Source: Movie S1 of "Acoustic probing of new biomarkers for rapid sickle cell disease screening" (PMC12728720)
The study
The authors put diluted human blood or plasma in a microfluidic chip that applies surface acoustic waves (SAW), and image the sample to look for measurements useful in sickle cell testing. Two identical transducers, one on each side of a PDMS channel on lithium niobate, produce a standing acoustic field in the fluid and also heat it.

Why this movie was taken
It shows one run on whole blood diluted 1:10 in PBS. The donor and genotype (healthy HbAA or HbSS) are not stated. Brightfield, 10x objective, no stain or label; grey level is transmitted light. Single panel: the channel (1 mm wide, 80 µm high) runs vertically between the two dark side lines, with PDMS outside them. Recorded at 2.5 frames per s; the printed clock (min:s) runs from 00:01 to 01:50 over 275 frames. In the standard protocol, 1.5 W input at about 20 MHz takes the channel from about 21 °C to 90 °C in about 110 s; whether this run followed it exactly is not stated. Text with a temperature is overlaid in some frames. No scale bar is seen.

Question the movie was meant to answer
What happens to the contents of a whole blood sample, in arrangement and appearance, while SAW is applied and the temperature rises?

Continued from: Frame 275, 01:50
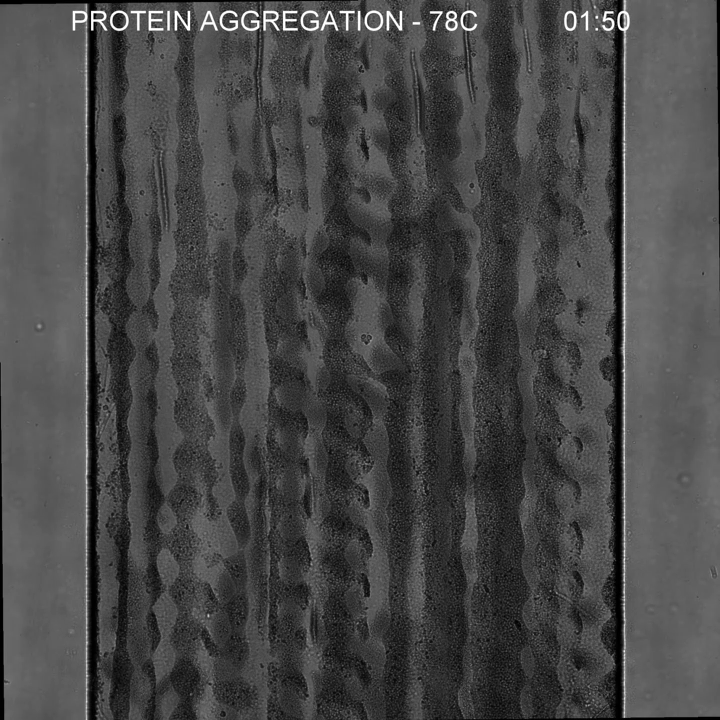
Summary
Red cells are flexible bags of haemoglobin, denser and stiffer than PBS, so sound can move them while heat tests their proteins. They stay dispersed until about 00:08. After SAW starts (00:09, 22 °C), they gather within seconds, first toward one end of the view, into lanes mostly about 105 to 120 µm apart, as expected if radiation force drives them to pressure nodes. They then repack slowly into islands repeating about every 84 µm.

Heat first shows at about 00:39 to 00:44: cells change from broad discs to compact dots about 6 µm across and aggregates tighten, probably because spectrin fails and discs become spheres. Between 01:03 and 01:08 (label 70 °C), packing loosens while cells keep their size. From about 01:10 the cells pale while the fluid darkens, so haemoglobin has probably escaped, leaving ghosts. From about 01:19 (label 78 °C), released haemoglobin and plasma proteins probably unfold and aggregate. The fluid stops darkening by about 01:31, and diffuse shadows become dark, scalloped borders by about 01:36, mostly set by 01:50, although one dark tongue still advances. The final deposit preserves much of the acoustic pattern.

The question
The movie answers this clearly for arrangement and appearance, but only partly for mechanism. Blood passes from dispersed cells (00:01) to lanes (00:17), compact islands of probable spheres (00:54), faded ghosts (01:22) and a patterned, probably coagulated deposit (01:50).

Lysis is well supported because cells and fluid change in opposite directions, cells fastest at 01:10 to 01:13. The paper's plasma run helps: without red cells, its whole channel darkens by only about 5 percent, against more than a quarter for the fluid here, so red-cell contents probably cause most of the darkening. Its proteins also aggregate visibly, by a 60 °C label at about 00:49, so plasma protein could aggregate here before the 78 °C label. Brightfield cannot identify the proteins or separate absorption from scattering. Sphering is inferred from cell size and packing, and fits spectrin denaturing at 49 to 50 °C (PMC6526551). The stage labels give only approximate temperatures, but imply faster heating early than late. Sound and heat act together in both runs, so their effects cannot be fully separated. One run of unknown genotype cannot show a sickle-specific difference.

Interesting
1. Pale, bright-rimmed cells form mobile groups between red-cell islands; one jumps about 140 µm in under a second near 00:54. They are probably red cells held at another depth, because one group works loose from a dark bar, a dark strand later turns bright-rimmed, and their spacing of about 8 µm resembles that of red cells. White cells are not excluded. A nuclear dye with CD45 staining, and focusing through the depth, would test this.

2. An isolated trio, left behind when a strand of red cells drew back, stays dark to the end while surrounding cells empty. It could be red cells with haemoglobin fixed in place, another cell type or debris stuck to a surface. Its persistence is clear, but its identity is not. Membrane and nuclear dyes, with absorption imaging at the haemoglobin Soret band, would help.

3. The late deposit forms lanes and scalloped borders that keep the 84 µm repeat. Plasma alone also aggregates in lanes about 100 µm apart but without a clear 84 µm repeat, so sound probably sets the lanes and ghosts may add the scallops. Compare cell-free haemolysate and washed ghosts, with SAW switched off before 78 °C while external heating continues.

